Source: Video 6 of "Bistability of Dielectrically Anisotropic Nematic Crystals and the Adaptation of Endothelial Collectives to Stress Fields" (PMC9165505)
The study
The authors grow confluent monolayers of primary human umbilical vein endothelial cells (HUVECs), expose them to unidirectional laminar flow in a parallel-plate flow bioreactor, and follow cell shape, orientation and polarity. They compare low (1.4 Pa) and high (8 Pa) wall shear stress, and changes from one to the other.

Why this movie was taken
Other experiments switch the shear stress abruptly; here it is changed gradually. Top panel: greyscale transmitted-light view of the living monolayer (probably DIC; the mode is not stated for this movie), with no fluorescent marker. The white arrow is presumably the flow direction, left to right. Bottom panel: plot of applied wall shear stress (Pa) against time (min), drawn as the movie runs: 8 Pa for about the first 8 h, then about 2 h each at 6 and 4 Pa, then 1.4 Pa from about 12.5 h to the end. Printed clock 00:00 to 47:35 h. Scale bar 100 µm. The frame interval is not stated.

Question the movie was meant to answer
How do cell shape, orientation and the monolayer as a whole behave over time when shear stress is lowered in steps?

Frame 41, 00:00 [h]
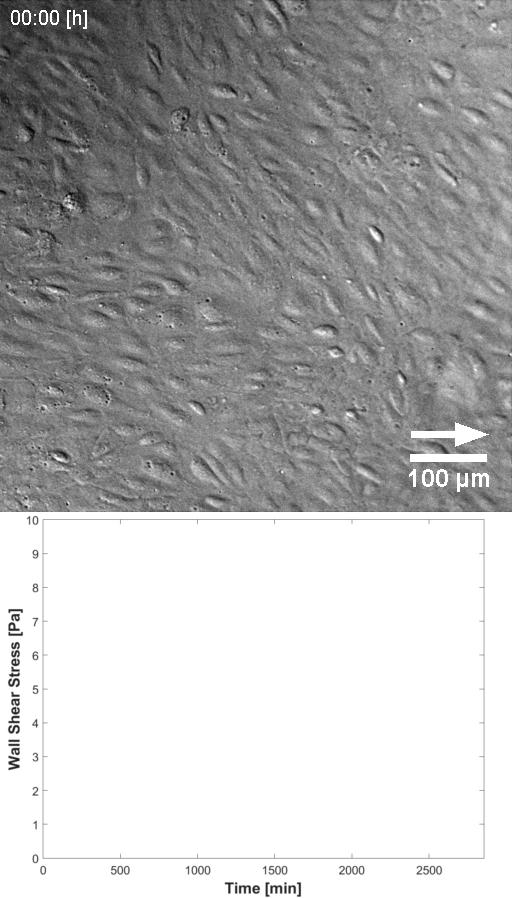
These endothelial cells (HUVECs) form a confluent sheet one cell thick, like the inner lining of a vessel, with their upper surface exposed to flow. In other work, endothelial cells sense shear through junctional complexes (PECAM-1, VE-cadherin, VEGFR2), ion channels and the glycocalyx. They respond over hours by remodelling actin stress fibres, adhesions and junctions, so that they elongate and orient relative to flow while staying joined as a barrier. At moderate shear, about 1 to 2 Pa, HUVECs typically align with flow, whereas very high shear can give a different orientation or disturb the sheet. This experiment loads the cells at 8 Pa and then steps down to 1.4 Pa, asking whether shape and order follow the load and how reversibly.

The monolayer now looks intact, with no open gaps, and the thick nuclear regions stand out as oval bulges while the thin borders are hard to trace. The cells are moderately elongated but share no single axis: neighbours in the lower left lie roughly along the flow, while those across the centre and upper part lie obliquely to it. Such local patches probably reflect crowding and neighbour contact rather than flow, although any earlier flow exposure is unknown. A few granular, vacuole-rich cells may be stressed. No shear has yet been plotted, so this is the baseline.

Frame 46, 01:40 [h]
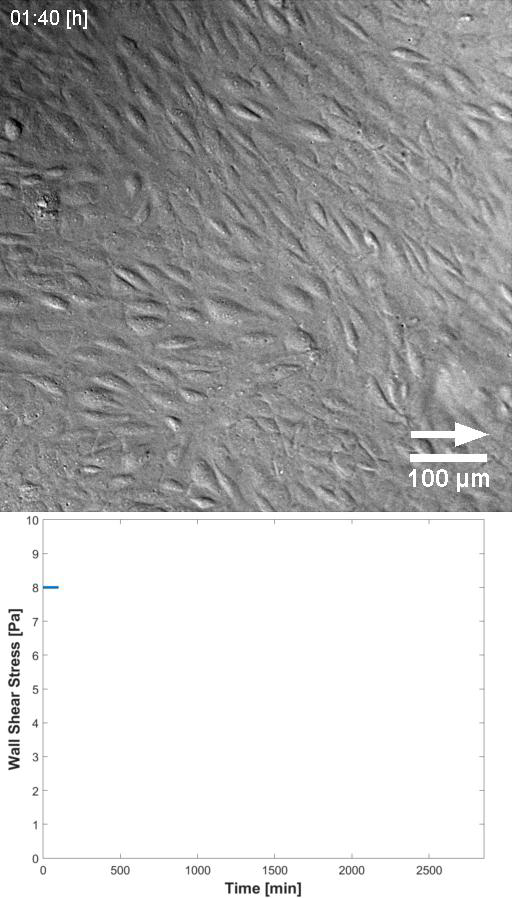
Under 8 Pa, the endothelial cells begin to change shape but have not turned to a common axis. By 01:40 many nuclear regions, especially across the upper and right parts of the sheet, look slimmer and more spindle-like. Those cells still lie obliquely to the flow, and the lower-left patch still lies roughly along it. In other endothelial studies, Ca²⁺ and kinase signalling responds to shear within minutes, whereas stress fibres, adhesions and junctions take hours to reorganise. Elongation here may therefore follow the axis each patch already had.

Below and to the right of centre, a compact, refractile cell breaks into granular fragments by about 00:40, probably a dying or weakly attached cell. The brightest compact cell, higher up on the right, instead keeps its attachment and only becomes less regular by 01:40, so refractility alone does not mean loss. The granular cell in the upper part also disappears, while another near the left edge persists. No lasting hole opens, so neighbours probably cover these sites. Thin border-like ridges in the lower centre become sharper, which could reflect junctional or edge remodelling, although a small focus change could add to it.

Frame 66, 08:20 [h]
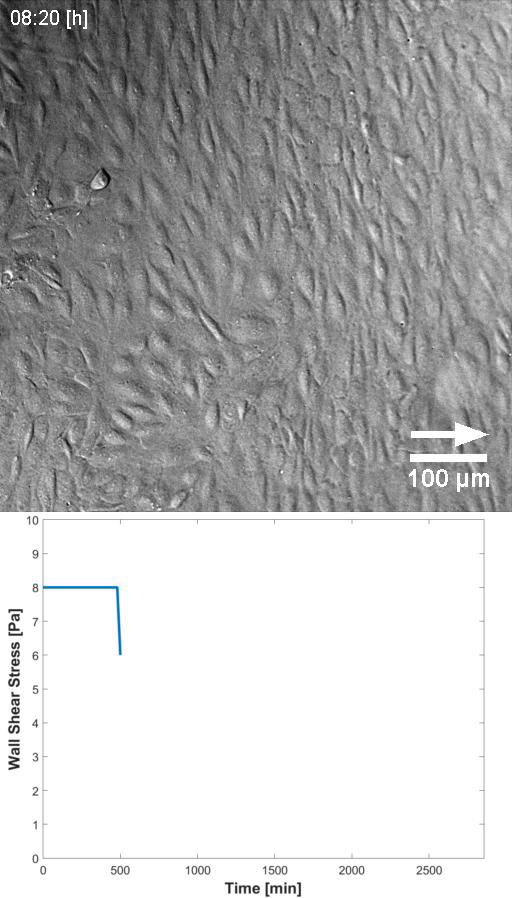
Sustained 8 Pa shear turns most of the endothelial cells across the flow instead of along it. The turn is slow and continuous: the average cell axis lies about 40° from flow near 01:40, about 60° at 06:00 and nearly 70° by 08:00, and it has not levelled off. Cells in the upper and right parts lead and are the steepest at 08:20. Their existing axis was therefore not fixed. The gradual, collective turn suggests that stress fibres, adhesions and junctions are being remodelled together, with neighbours helping to align one another. It also fits reports that HUVECs align with flow at about 1 to 2 Pa but become misaligned or perpendicular outside that range (PMC4337723).

The lower-left patch lags: its cells keep near the flow axis for the first 3 to 4 h, then become more oblique. Where the two orders meet, cells converge in a disordered, star-like zone, probably a mismatch in alignment.

Granular cells persist at the left edge. Nearby, a flat cell draws in by 07:40 and stands up as a bright, rounded body on thin strands at 08:00 to 08:20. This could be mitotic rounding or lost adhesion. The sheet shows no clear large gap. Shear fell to 6 Pa only about 20 min ago, so this order mainly records the 8 Pa response.

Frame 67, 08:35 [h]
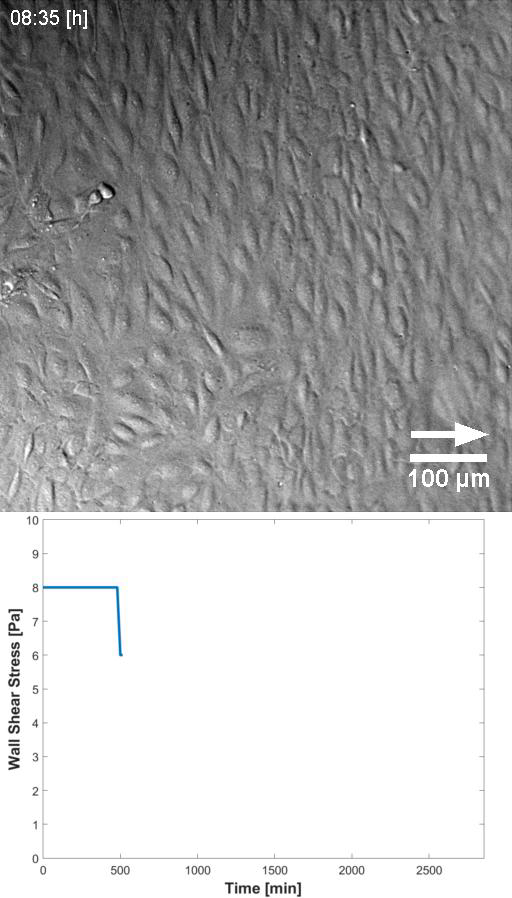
Most of the endothelial sheet keeps its across-flow order over these 15 min at 6 Pa. Cells on the right remain nearly perpendicular to flow, and the disordered patch at lower left still has mixed axes. The field shifts as a unit, by about 15 µm, so that movement is not migration. Lack of reorientation this soon is expected if the order is held by stress fibres, adhesions and junctions that take hours to rebuild, so it does not show whether 6 Pa can sustain it.

The clear change is local: the cell near the left edge that rounded up after 07:40 now consists of two smooth, rounded bodies pressed together, with strands still running upstream to the granular material. Rounding for roughly 40 min and then splitting in two is what a dividing cell does, so this is most likely cytokinesis inside the loaded monolayer. The strands would then be retraction fibres that keep the mitotic cell anchored against the flow. Blebbing of a dying cell could also give two lobes, and the fate of the two bodies will decide between them. No clear gap opens beneath them.

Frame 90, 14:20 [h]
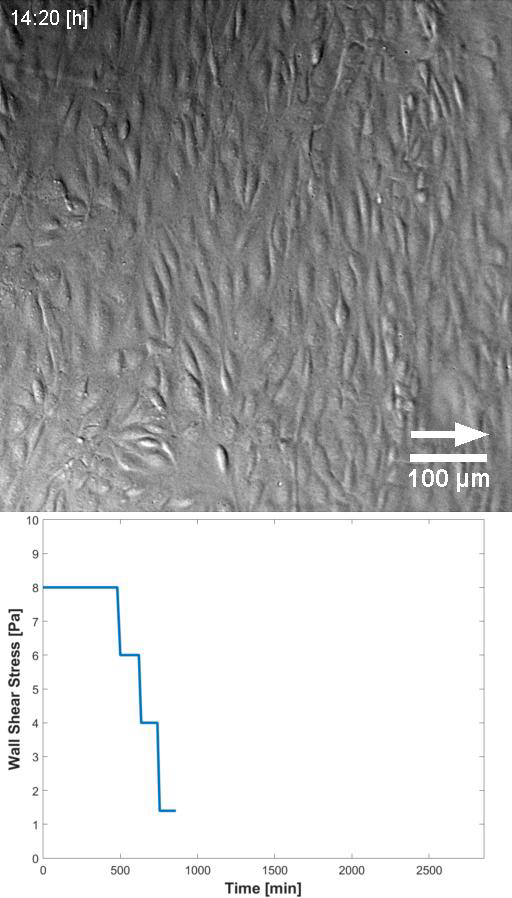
Stepping the load down to 6, 4 and then 1.4 Pa has not yet undone the across-flow order, and the endothelial cells even extend it: the average axis goes on turning, from about 70° to nearly 80° from flow. By about 12:20 the oblique cells left of centre have become slimmer and steeper, and at 14:20 most of the sheet is near-perpendicular to flow. Either 6 and 4 Pa still favour this axis, or stress fibres, adhesions and neighbour contact carry the earlier response forward. With under 2 h at 1.4 Pa, the cells have had too little time to show whether they will realign with flow.

The lower-left patch remains the exception: a fan of cells there keeps an axis close to flow, bordered by steeper neighbours, so the mismatch persists.

The two bodies near the left edge flatten from 09:05, and by about 10:20 they are two slim cells side by side in the sheet. This supports division, so the monolayer can still renew itself at 6 Pa. A cell above the fan rounds up by 12:50 and gives two bodies by 13:20, possibly another division. A small bright body at the fan's downstream tip draws out into a slim cell by 13:20, so rounding here is not always loss. The granular material at the left edge diminishes, and no clear gap opens.

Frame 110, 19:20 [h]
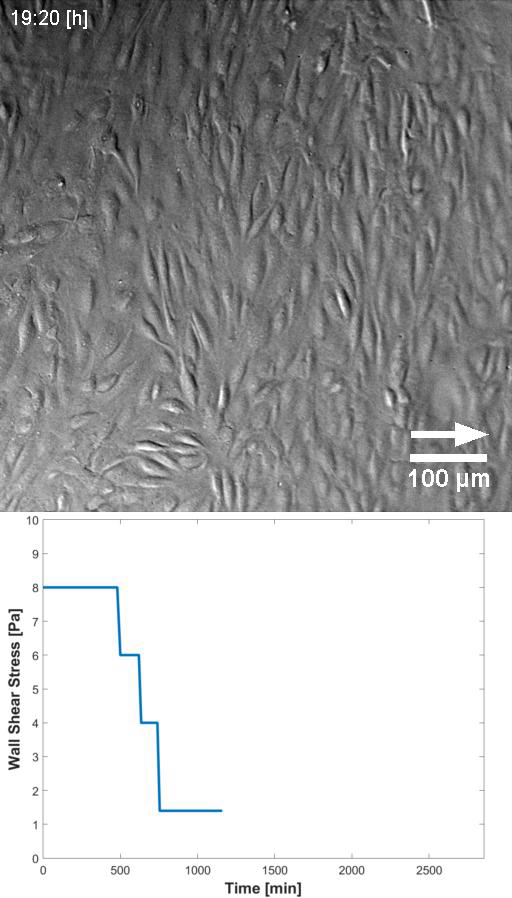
Nearly 7 h at 1.4 Pa has not reversed the across-flow order in most of the sheet, but the lower-left endothelial cells are beginning to favour the flow axis. Cells on the right and centre stay near-perpendicular, although the 8 Pa turn took a similar time or less. The existing order therefore has memory, probably held by stress fibres, adhesions and packing among like-oriented neighbours.

The fan, previously the laggard, becomes a compact group of slim, parallel cells and shifts a little downstream. Around it, an oval cell upstream tips from steep to oblique by about 16:05, and cells along the fan's upper border lie flatter from about 16:50. Cells just downstream remain steep, so the boundary is still sharp. The fan may seed realignment through neighbour contact, or these weakly ordered cells may simply yield first to low shear.

The dark, refractile cell at upper left shrinks to a small remnant by 18:35, probably retracting or dying, with no clear gap opening.

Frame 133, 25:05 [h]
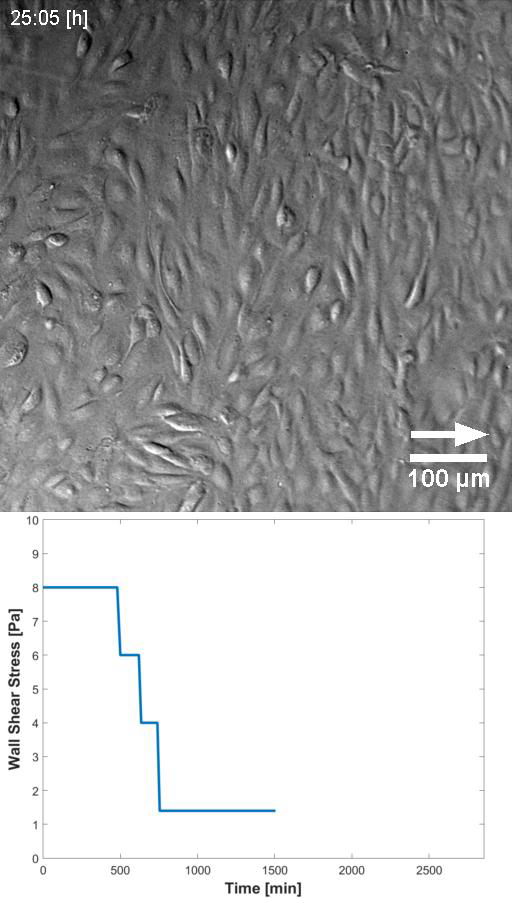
Over 12 h into 1.4 Pa, the endothelial sheet is losing its across-flow order, but has not yet replaced it with order along the flow. In the left half and lower centre, slim, steep cells give way to shorter, more oval cells with mixed oblique axes, while many on the right stay steep. This fits slow disassembly of the stress fibres and adhesions built at 8 Pa, with a disordered intermediate before any new axis forms.

The fan is not clearly seeding realignment, as I had suggested: its cells tip to a more oblique axis by 25:05, and order loosens well beyond it.

From about 21:20, thick, rounded, granular cells become more common on the left, and some draw out tails. Two cells round up at the fan's downstream end by 22:05. One swells into a pale balloon at 23:35 and collapses to a remnant by 23:50, suggesting membrane failure; the other loosens, slides downstream and is gone by 24:35. Weakened adhesion and death therefore accompany the remodelling.

The sheet also still divides: at the upper right a steep spindle thickens and rounds from 21:20, splits into two equal bodies at 22:35, and both flatten into the sheet by about 24:05. No clear gap opens, so junctions or spreading neighbours apparently maintain cover.

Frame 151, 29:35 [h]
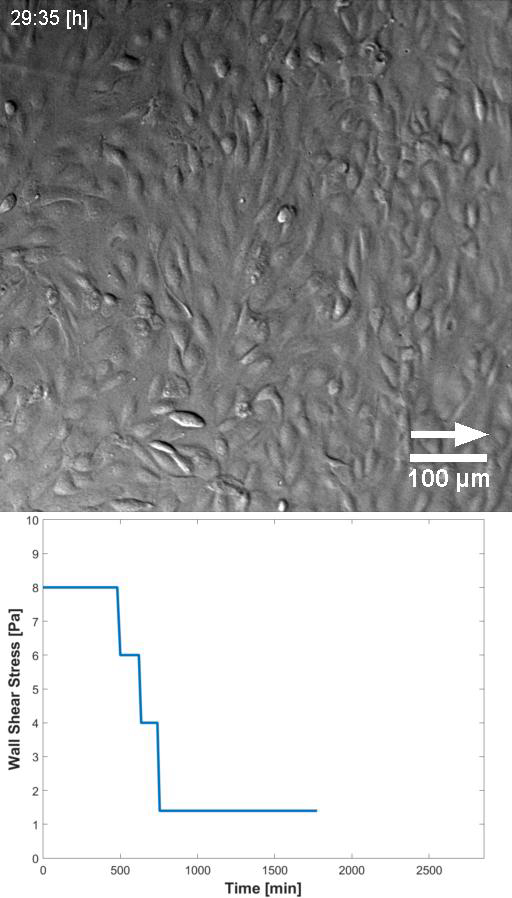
The across-flow order keeps dissolving about 17 h into 1.4 Pa, and loosening now reaches the right side. Many endothelial cells there become shorter and rounder, especially in the upper right from about 28:05, though some slim, steep cells remain. On the left, cells are broad, low in relief and mixed in axis, with only a few near the flow axis. Tension along the old axis has probably relaxed, letting cells spread before any new axis is established.

The fan is down to a few thick spindles among flatter neighbours, so it still is not recruiting the sheet.

Cell loss accompanies the remodelling. A central cell swells by 27:20, then collapses into granular fragments by 28:05, favouring death over division. The tailed cell rounds into granular lobes, and an angular, granular cell near the left edge is gone by 28:50. Neighbours curve around some of these sites, and no clear gap opens, suggesting that they spread to maintain cover.

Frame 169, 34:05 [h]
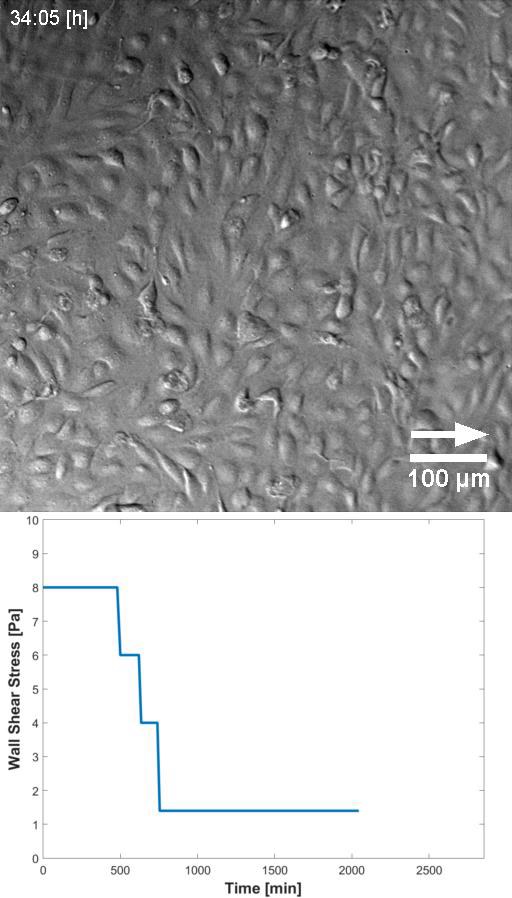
About 21 h into 1.4 Pa, the endothelial cells have largely lost the across-flow order, and along-flow order is only patchy. Cells on the right are mostly short and oval, with some still steep. Groups at the upper left and lower centre now lie closer to the flow axis, but their neighbours remain mixed. This may be early realignment, or drift among cells no longer held by the old tension.

The fan loses one of its last thick spindles: smooth at 29:35, its edge is ragged by 30:20, it contracts into a refractile, blebbing body by 31:05, and only fragments remain at 33:20. That sequence favours death and detachment over division. The spindle beside it persists obliquely, becoming slimmer.

Left of centre, a granular cell pulls into a triangle on a long across-flow strand, probably contracting against a remaining attachment, while a slim neighbour shrinks to a small remnant. No clear gap opens, so neighbours apparently still cover these losses.

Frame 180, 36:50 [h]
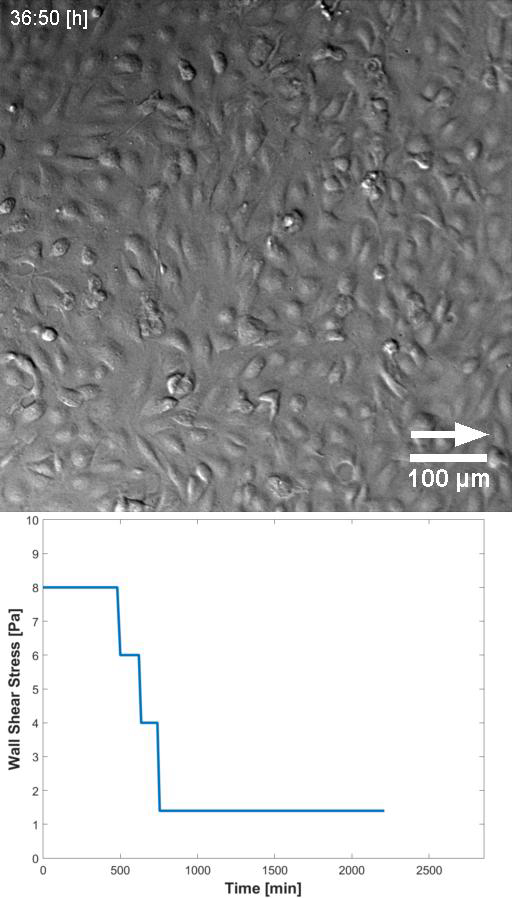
About 24 h into 1.4 Pa, the endothelial sheet remains without a common axis. Short, oval cells now dominate the right side, and the near-flow groups at the upper left and lower centre have not clearly spread. The possible early realignment noted at 34:05 is therefore still unconfirmed: losing the old order has not been enough to impose a new one.

Attachments made along the old axis keep failing. The triangular cell left of centre loses its across-flow strand by about 35:05 and slumps into a compact, vacuolated mass, supporting contraction against a last anchor and probably degeneration. In the fan, the remaining thick spindle separates into slimmer oblique cells and a short oval one downstream.

Near the left edge, a cell rounds up and stays bright and round to 36:50, while a slim cell below it thickens beside its granular neighbour, leaving two oval bodies by 36:20. Division is possible there, but retraction is equally plausible. On the right, a blebbing cluster suggests further death.

Cover is no longer clearly perfect. At the lower right, an arc of cell edge closes into a smooth, sharply rimmed circle about 25 to 30 µm across by 35:20, and it narrows again by 36:50. This could be a small opening between or through cells that neighbours are drawing shut, or a large vacuole; no larger gap appears.

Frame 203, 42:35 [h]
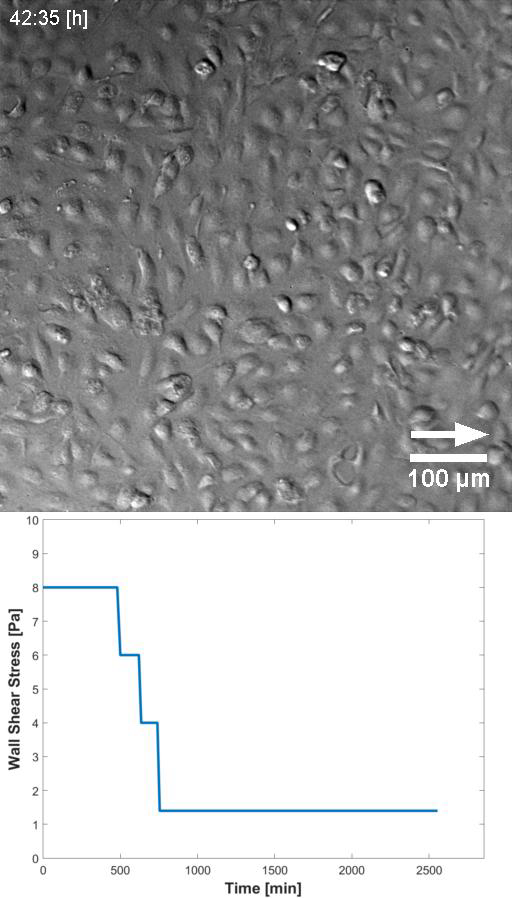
About 30 h into 1.4 Pa, the endothelial sheet is still losing its old shape more than gaining a new order. Slim, steep cells left of centre fade into lower, broader neighbours, and the near-flow group at lower centre becomes shorter and more oval. The early realignment suggested at 34:05 therefore has not consolidated, perhaps because injury, crowding or age of the culture now competes with the flow cue.

Cell loss continues. An angular cell at lower centre vanishes within an hour, and slim cells at lower right shrink into granular remnants. The cell that rounded up near the left edge stays round until about 38:20, nearly 3 h, then crumples into a granular body without daughters, so it was dying or stalled in mitosis. An oval cell below it swells by 39:05 and collapses soon after. Near the centre, a compact refractile cell persists throughout, and another from 38:50; slow retraction or death is likelier than mitosis for these. A granular cell at the left breaks into small fragments by 42:35.

The rimmed circle at lower right shuts by about 38:20, but a rim reopens there from 39:20, and by 42:35 two smooth, rimmed areas lie side by side, the larger 35 to 40 µm across. Opening, closing and reopening suits small breaks that the sheet repairs and loses again, although vacuoles are not excluded.

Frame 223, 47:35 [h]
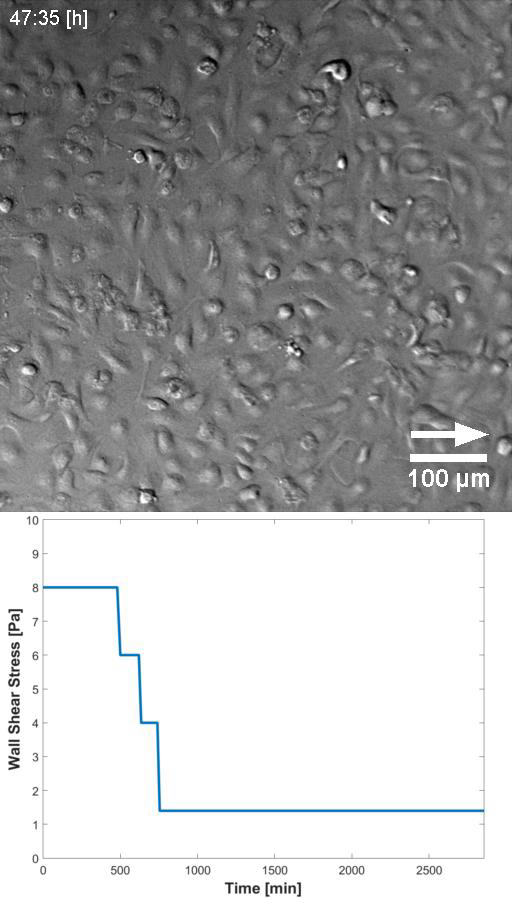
After about 35 h at 1.4 Pa, the endothelial sheet ends without a shared axis. Short, oval cells dominate, and the few slim ones point in different directions, some steep and others nearer the flow axis. Stepping the load down thus released the across-flow order without producing clear alignment along flow. The remaining cells may be too damaged or weakly coupled to repolarise, though more time might be needed.

Cell loss continues. Right of centre, a smooth refractile cell becomes lobed by 44:20, then contracts to an angular remnant by 46:50, favouring death over mitosis. Below the centre, a granular cell's edge turns bright by 46:50 and a bright, fragmented body sits there by 47:35, probably from rapid blebbing. The compact, refractile cell near the centre, bright for many hours, abruptly collapses into a dull, angular remnant at about 46:20, supporting slow death rather than a prolonged mitosis.

Cover is also under strain. A second smooth, round area appears left of centre in the upper part of the sheet at about 45:05, and within half an hour it is some 35 µm across, edged by the drawn-out margins of its neighbours. With the rimmed areas at lower right, which change outline and lose their sharp rims, this suggests small breaks in the sheet, although vacuoles cannot be excluded. No large gap opens.

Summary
This endothelial sheet is a joined, flow-loaded lining whose cells appear to set their axis by slowly remodelling stress fibres, adhesions and junctions (known from other work, not visible here). At 00:00 it was confluent, with patches of differing orientation. Under 8 Pa, oblique cells slimmed by 01:40 and turned steadily across the flow, the average axis going from about 40° to nearly 70° from flow by 08:00, with a lagging patch at lower left. The turn continued through the 6 and 4 Pa steps, and across-flow order peaked at about 15 to 17 h, already 3 to 4 h into 1.4 Pa. It was largely held at 19:20, then dissolved, first on the left (25:05), then on the right (29:35), and was largely gone by 34:05 to 38:00. Cells became short and oval, and near-flow groups did not consolidate. At least two cells rounded, split and respread as daughters (07:40 to 10:20 and 21:20 to 24:05), so the sheet could divide, but ballooning, blebbing and fragmentation became common later. No large gap opened, but small rimmed areas, probably brief breaks or else vacuoles, appeared at lower right from about 35:20 and at upper left of centre from 45:05. The sheet ended at 47:35 without a shared axis.

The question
Partly answered. Lowering shear in steps did not promptly reverse the across-flow order: cells stayed slim and steep through 6 and 4 Pa and for hours at 1.4 Pa (08:35, 14:20, 19:20). They then shortened and lost their common axis (25:05, 34:05), without clear alignment along flow by 47:35. The monolayer kept broad cover but accumulated rounded, granular and dying cells. In the paper's companion movie of an abrupt drop from 8 to 1.4 Pa, the across-flow order lasted about 6 to 7 h and cells then lay closer to flow by about 11 h, so this gradual change was not faster. That comparison is one field each at different magnification, so it is only suggestive. The movie does not show whether the loss of order and the damage come from the lower shear, the earlier 8 Pa or time in culture. It has no controls or junction labels.

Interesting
1. Order outlasts its load. Half of the across-flow order was built in about 5 h at 8 Pa and it kept growing after the load fell, but half was lost only about 18 h after 1.4 Pa began. Stress fibres, adhesions and neighbour packing may store orientation. The delay is clear, the mechanism a guess. Test: live actin and paxillin imaging, with brief ROCK inhibition after the step-down.

2. The lower-left patch resists turning, and a sharp mismatch forms at its border (08:20 to 19:20). It may act as a nematic defect that concentrates stress; cells at its downstream end balloon or detach at 23:35 to 24:35. Confidence is low to moderate. Test: map orientation, traction, division and death sites across many fields.

3. Cell loss rises late, while broad cover persists apart from small rimmed areas. Survivors probably spread over the sites, and the loss may itself prevent realignment. Increased loss is fairly certain, its cause unknown. Test: caspase and VE-cadherin reporters with a permeability assay, against 48 h controls at constant 1.4 and 8 Pa.

